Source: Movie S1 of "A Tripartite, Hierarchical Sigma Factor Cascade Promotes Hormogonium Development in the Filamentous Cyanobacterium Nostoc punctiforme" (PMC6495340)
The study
The authors ask what part three alternative sigma factors (sigC, sigF, sigJ) play in the development of hormogonia, a specialised filament type of this species that is known for gliding motility. They make in-frame deletions of each gene and compare the strains by motility assays, morphology, protein and polysaccharide detection, and RNA sequencing.

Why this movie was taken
It is the time-lapse motility assay of individual filaments, done alongside plate assays of colony spreading. Filaments had been induced to form hormogonia; the exact time since induction is not stated for the movie. Four labelled panels: wild type (top left), sigC deletion (top right), sigF deletion (bottom left), sigJ deletion (bottom right). Greyscale images without a fluorescent marker; filaments appear dark on a light background. The printed clock (min:s) runs from 00:00 to 19:45; 80 frames, so about 15 s apart. Scale bar 200 µm in each panel.

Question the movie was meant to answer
How do filaments of each strain behave over about 20 min, in movement and in arrangement, and do the deletion strains differ from wild type?

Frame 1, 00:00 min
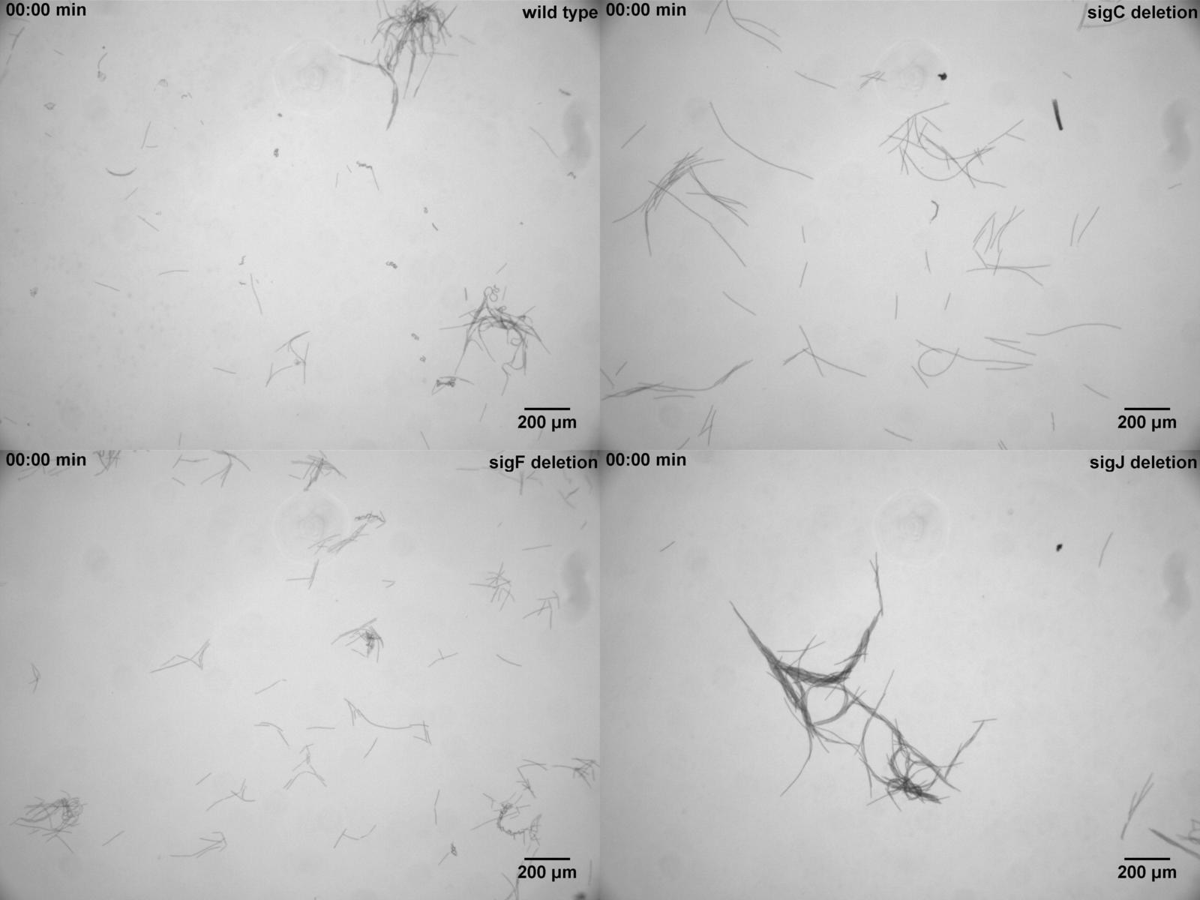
Each filament is a chain of *Nostoc punctiforme* cells. In other work, hormogonia form when vegetative filaments divide without growing in mass and break up, giving slender, tapered chains without heterocysts. They glide using type IV pili set in rings at the cell poles and extended at the leading pole; the filament also secretes hormogonium polysaccharide, to which the pili probably attach for traction (PMC12288463). Sigma factors direct RNA polymerase to the genes for these steps, so deleting sigC, sigF or sigJ could affect division, the pilus motor or the polysaccharide. The movie tests whether each strain can still glide and gather.

One frame cannot show motion, but the strains already differ in arrangement. Wild-type filaments, mostly straight and about 40–190 µm long when alone, lie scattered or joined in radiating tangles; the small kinked dark pieces among them are probably undifferentiated filaments. The sigC mutant has many longer filaments, some above 400 µm, in loose groups, which may mean less division-linked fragmentation. The sigF mutant's short filaments, up to about 160 µm, resemble wild type but sit in many small tufts. The sigJ filaments form thick, rope-like bundles in one large network. Bundling could come from gliding along neighbours, or from adhesion or settling before filming, so these clusters alone do not prove motility.

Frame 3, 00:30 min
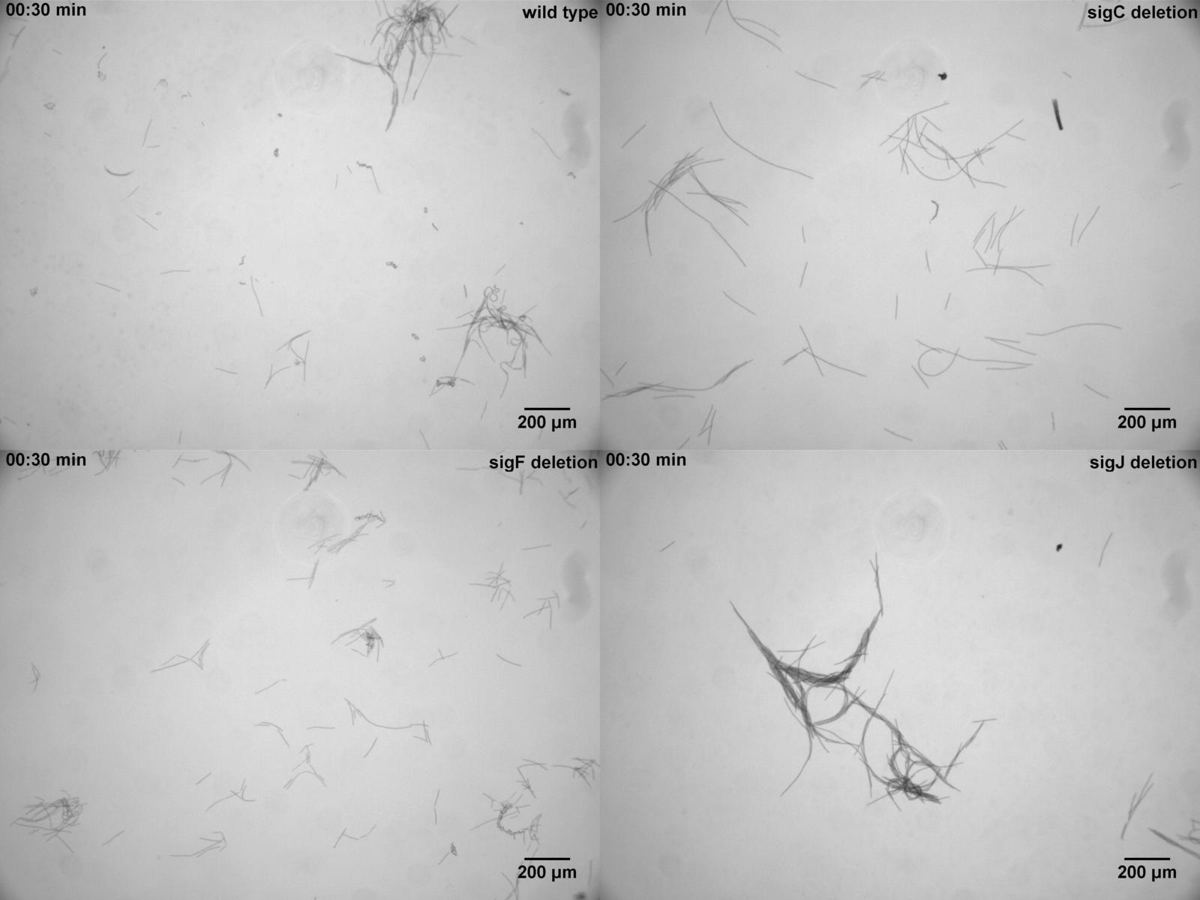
Wild-type hormogonia are already gliding. The curved lone filament slips roughly 10 µm along its own arc, and most straight lone filaments creep about 5–15 µm along their long axes, in different directions. In the upper tangle one side arm reaches nearly 20 µm farther out. In the lower tangle a looped chain and the tail chain overlapping its end begin to slide apart. The kinked dark pieces nearby stay put, so the field is not drifting or flowing. Movement along the filament axis fits pilus motors distributed along the chain pulling in a coordinated direction, although neither pili nor polysaccharide are visible here. Chains already differ in speed, but nearly every slender one moves.

The sigC, sigF and sigJ filaments show no displacement of their own in the same time, either singly or within groups. Thirty seconds is too short to call a strain immobile, yet a wild-type pace would already have shown at the tips of isolated filaments.

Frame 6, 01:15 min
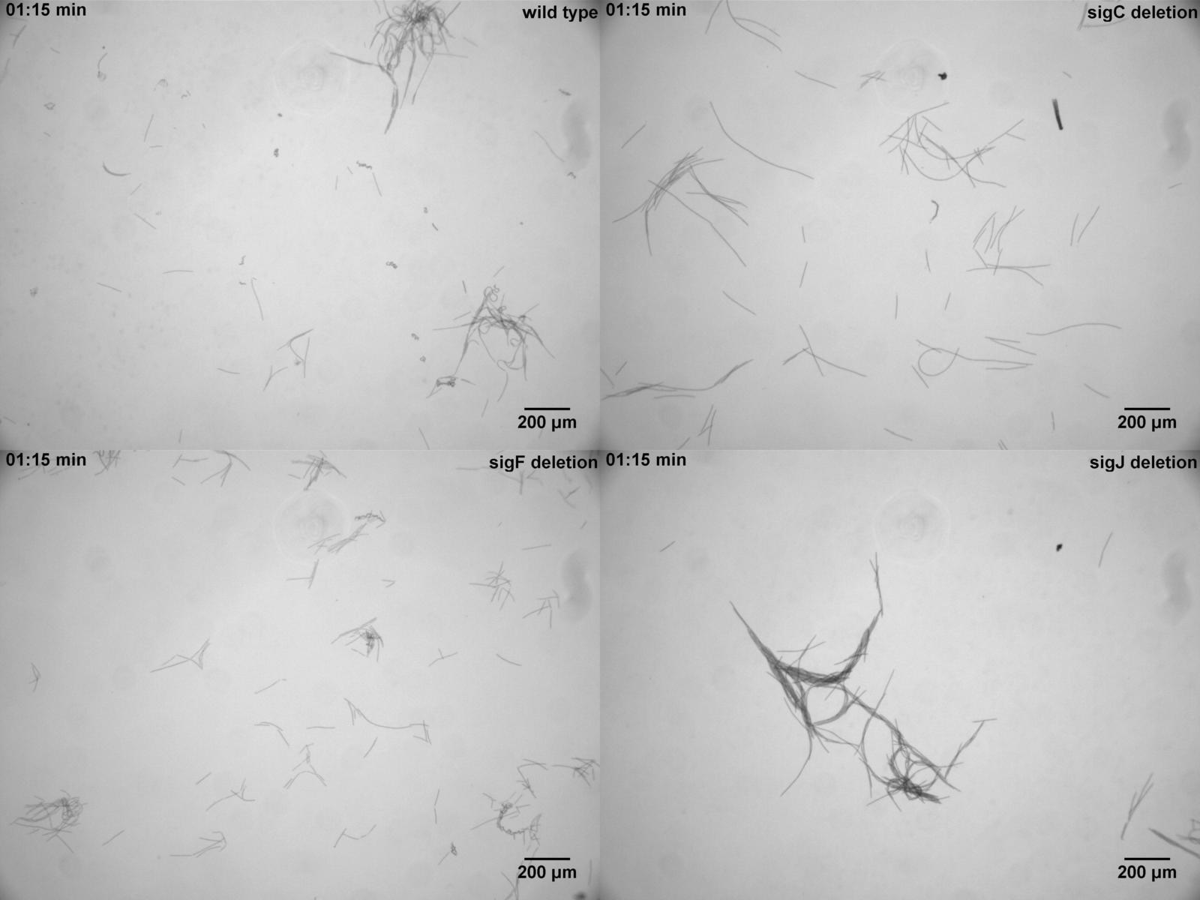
Wild-type hormogonia keep gliding, and the first chain now leaves a cluster. Below the lower tangle, the tail chain slides one way while the looped chain it overlapped slides the other, until a clear gap opens between them. What looked like one filament was therefore two chains lying end over end, and their attachment is reversible.

The curved lone filament advances again in the same direction, its rear end leaving ground as its front climbs along the arc, for roughly 15–20 µm in 45 s. Keeping the same front and rear suggests that motors in its many cells still pull the same way. Most straight lone filaments have also moved 10–30 µm since the start, some as fast as the curved one, so contact with neighbours is not needed for gliding. In the upper tangle, strands change course and the side arms lengthen while the core stays put.

The sigC, sigF and sigJ filaments keep their positions, in groups and alone.

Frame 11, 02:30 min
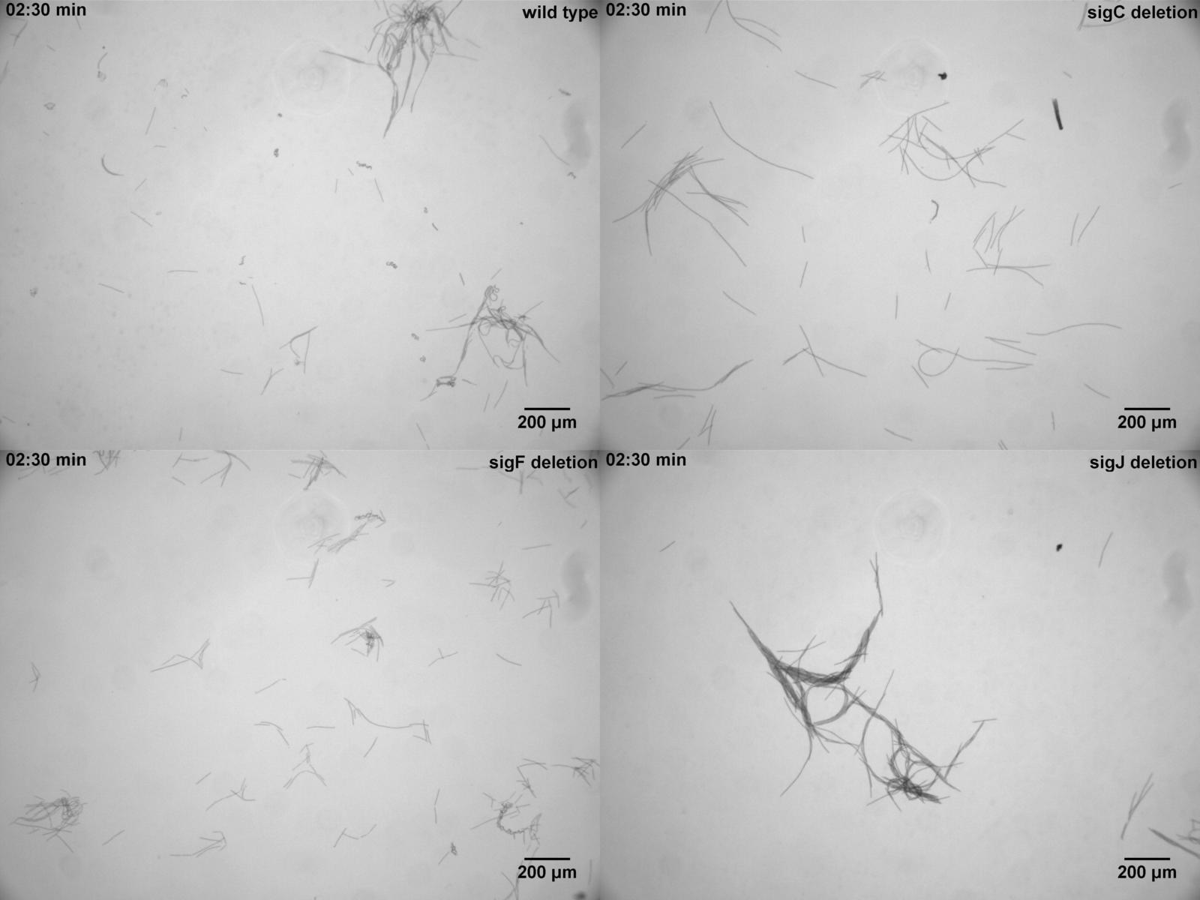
Wild-type filaments are gliding both alone and within clusters. The curved lone filament slides roughly 33 µm farther around its arc, about 0.45 µm/s, and straight isolated filaments shift along their own axes in different directions, mostly at about 0.1–0.5 µm/s. Such independent paths argue against flow and fit each chain being pulled by its own pili.

In the upper tangle one side arm reaches about 35 µm farther outward, while the tip of a free strand glides into the flank of the tapered bundle and joins it. Below the lower tangle, the freed tail chain moves clear, and a short lone filament glides the other way, into the core. Chains therefore join the clusters as well as leave them. They probably slide along neighbours or their shared polysaccharide, which would keep the clusters together while rearranging them.

The sigC and sigF filaments hold position, including isolated ones free of entanglement. The sigJ network also shows no rearrangement, so its bundles are not evidence of current gliding.

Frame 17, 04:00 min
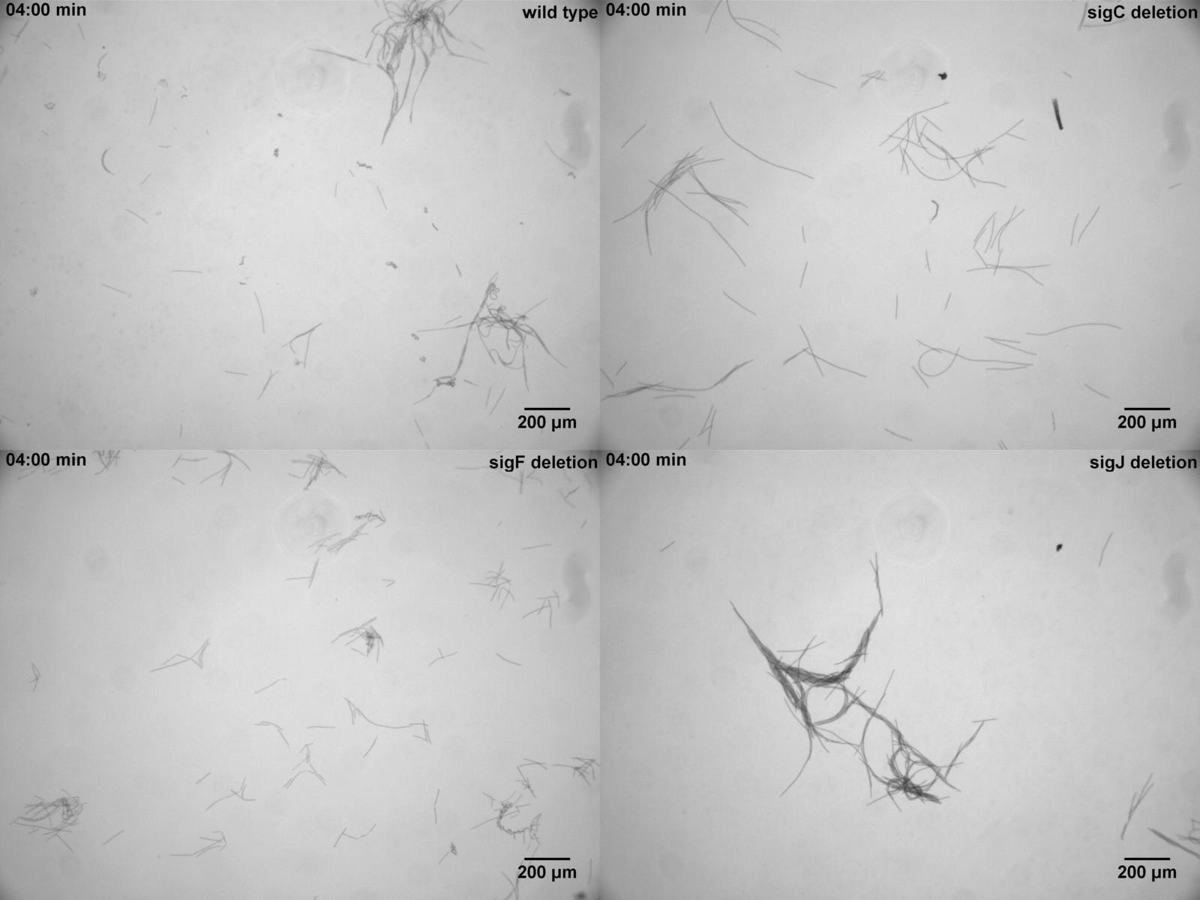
Wild-type filaments keep gliding, and their clusters are remodelled by the chains within them. The curved lone filament slides roughly 37 µm farther along its arc in 90 s, at an unchanged 0.4 µm/s and still with the same end leading, so its motors have held one polarity for about 4 min. Straight lone filaments also move along their long axes, most by about 10–40 µm.

In the upper tangle, strands loop outward and separate while the tapered bundle reaches about 30 µm farther and one side arm about 65 µm. In the lower tangle, strands draw into a straighter bundle and a filament extends beyond the edge. At its hooked top, one short chain glides inward while another starts to emerge beside it, so neighbours can pull in opposite directions.

The three mutants keep their arrangement throughout. At wild-type speed, even short sigF filaments should have moved visibly. Because they resemble hormogonia in length, sigF cells may complete fragmentation yet lack working pili or traction; the movie cannot say which.

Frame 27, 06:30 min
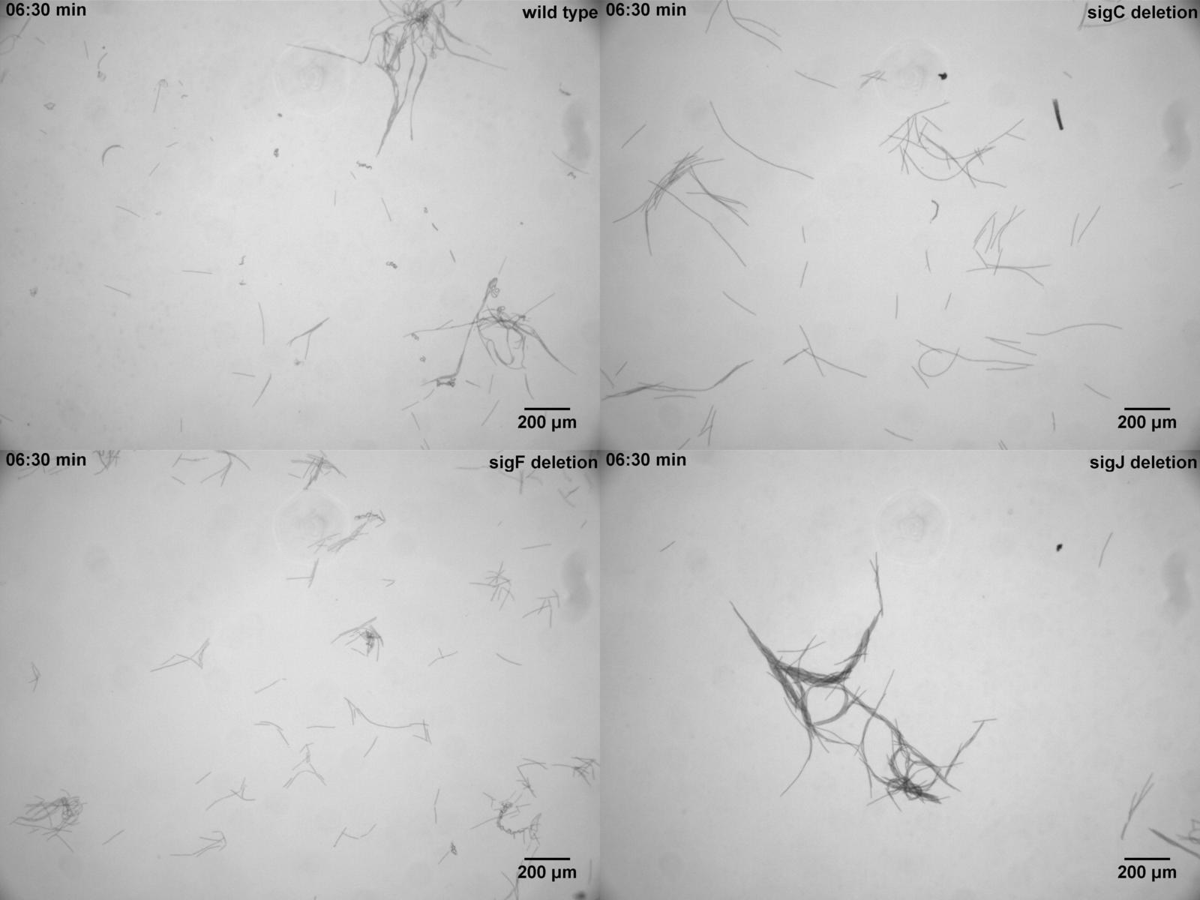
Wild-type hormogonia go on gliding, and their clusters now spread at the edges. The curved lone filament travels about 60 µm farther along its arc in 150 s, still with the same end leading and at roughly 0.4 µm/s, so its cells have kept one pulling direction for over 6 min. Straight lone filaments also move along their own axes, many by about 30–70 µm.

In the upper tangle, the side arms extend about 90 µm farther and the tapered bundle's tip about 60 µm, while strands behind them reorganise. Below the lower tangle, another chain slides out of the core until a gap opens behind it. At the tangle's hooked top, one short chain slides in and merges while its neighbour slides out past it and leaves. Both exchanges occur without reversal, each chain simply keeping its own direction. Leading chains probably pull on the surface, and others follow along them or on their polysaccharide.

All three mutants hold position. The isolated sigJ filaments away from the network are also still, so entanglement alone cannot explain that strain's immobility. Each mutant probably lacks pilus activity or traction, which this movie cannot separate.

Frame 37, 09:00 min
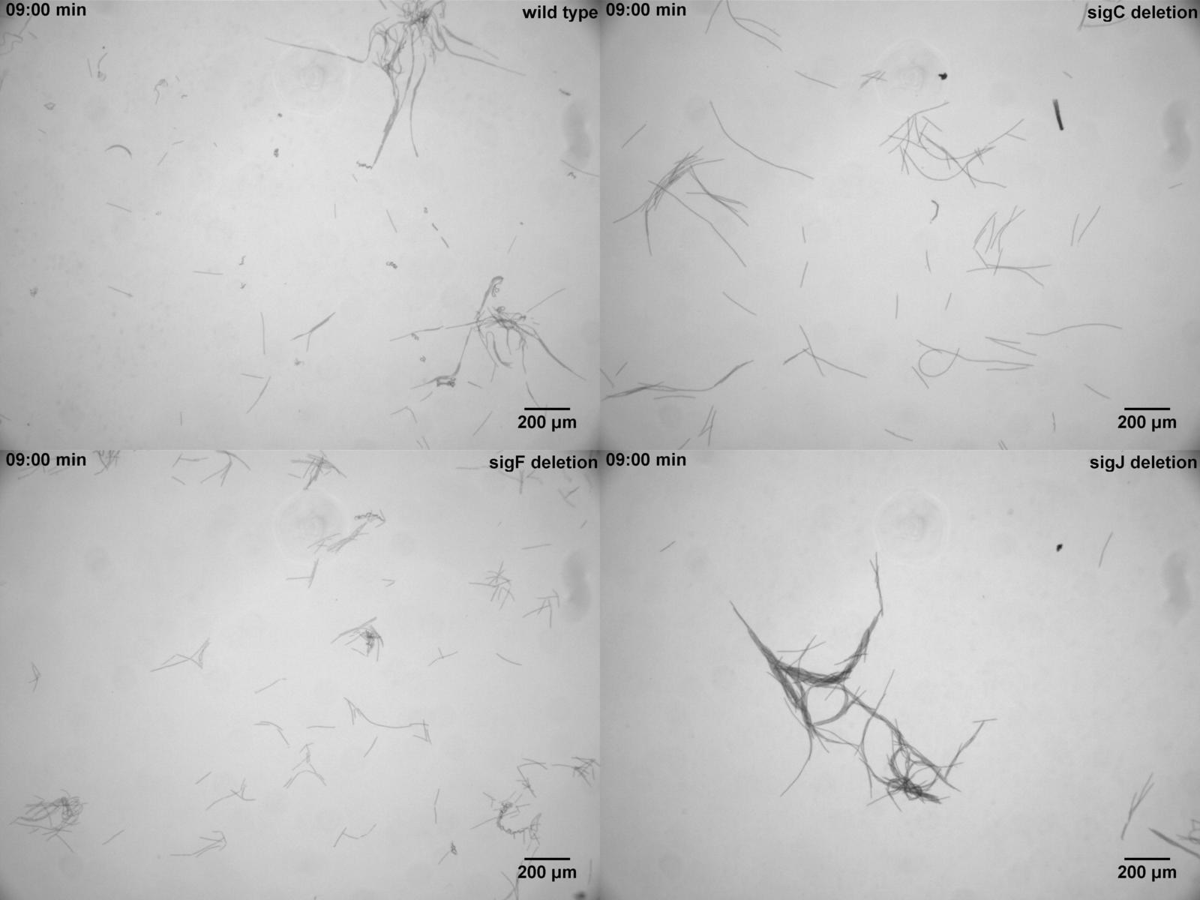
Wild-type hormogonia go on pulling both clusters outward along several radii at once, and more whole chains come free. In the upper tangle, the long side arm reaches roughly 95 µm farther. The strand beside the tapered bundle advances about 80 µm, and its inner end slides clear of the core, so it now travels on its own. The bundle's tip meets a kinked dark piece that has not moved, so the hormogonia came to it. In the lower tangle, the closed loops open into trailing strands while filaments on both sides lengthen their reach by about 40–65 µm; a break in one of these arms shows that it is made of chains in file.

The curved lone filament covers another 60 µm at about 0.4 µm/s, same end first. A short filament also glides about 70 µm into line behind a short piece that stays still; it may be following a polysaccharide trail, though chance alignment is equally possible.

The three mutants remain still, singly and in bundles. Nine minutes without axial movement makes a brief pause unlikely and favours a sustained loss of motility.

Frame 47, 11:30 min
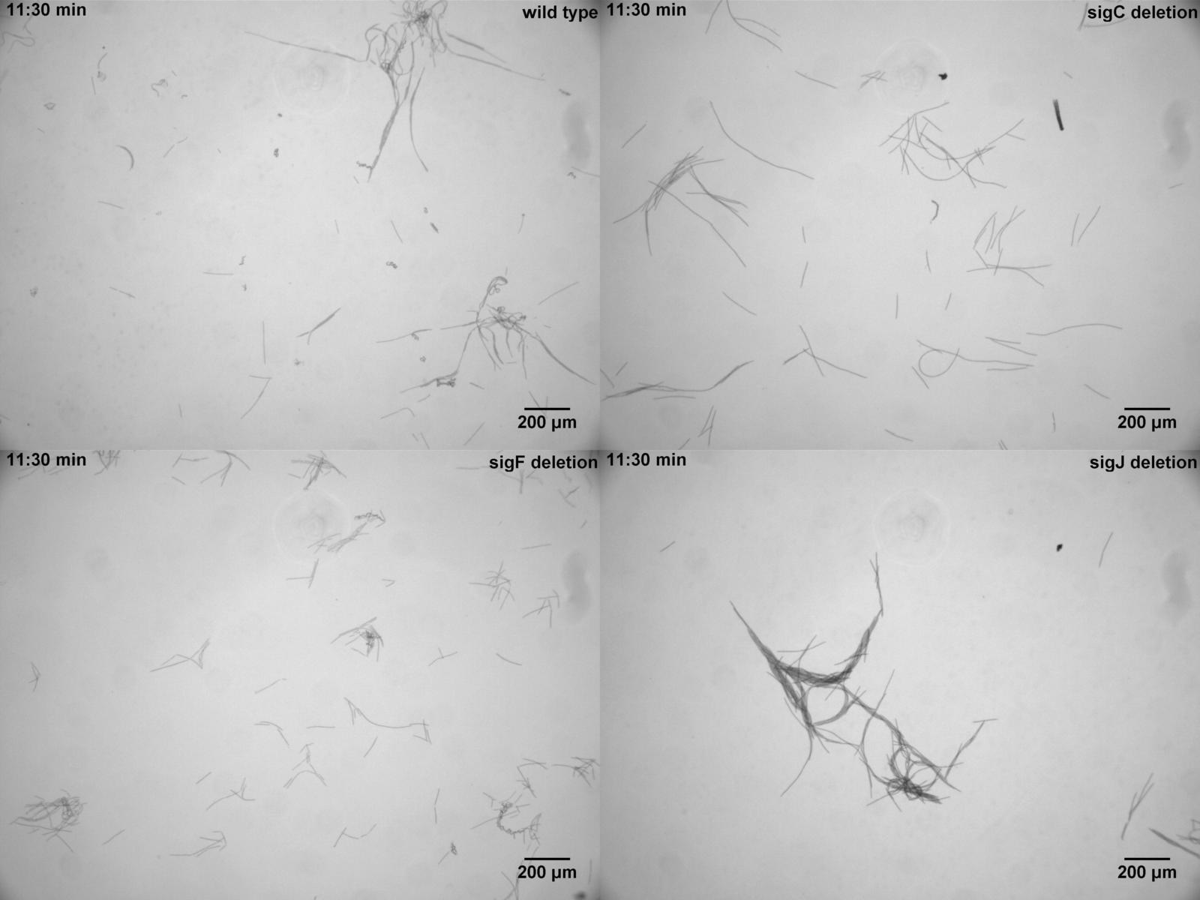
Wild-type hormogonia keep gliding, and filaments go on leaving or joining others. Beside the lower tangle, one more chain slides outward along its axis until a gap opens behind it. Among the lone filaments, a forked group closes into a tighter, nearly parallel bundle as its outlying chain slides up along the others. The short filament that had come into line glides onto the still piece ahead, so the two overlap as one darker piece. Bundles can therefore arise by gliding chains aligning, probably helped by surface polysaccharide.

In the upper tangle, the long side arm reaches roughly 95 µm farther and the strand beside the tapered bundle about 75 µm. The bundle's tip slides about 70 µm past the stationary kinked piece, so that piece does not block it. The curved filament advances another 55–60 µm, still in the same direction.

All three mutants hold position. The sigJ bundles look like the product of such alignment, yet nothing slides within them, so they probably formed by adhesion or before filming.

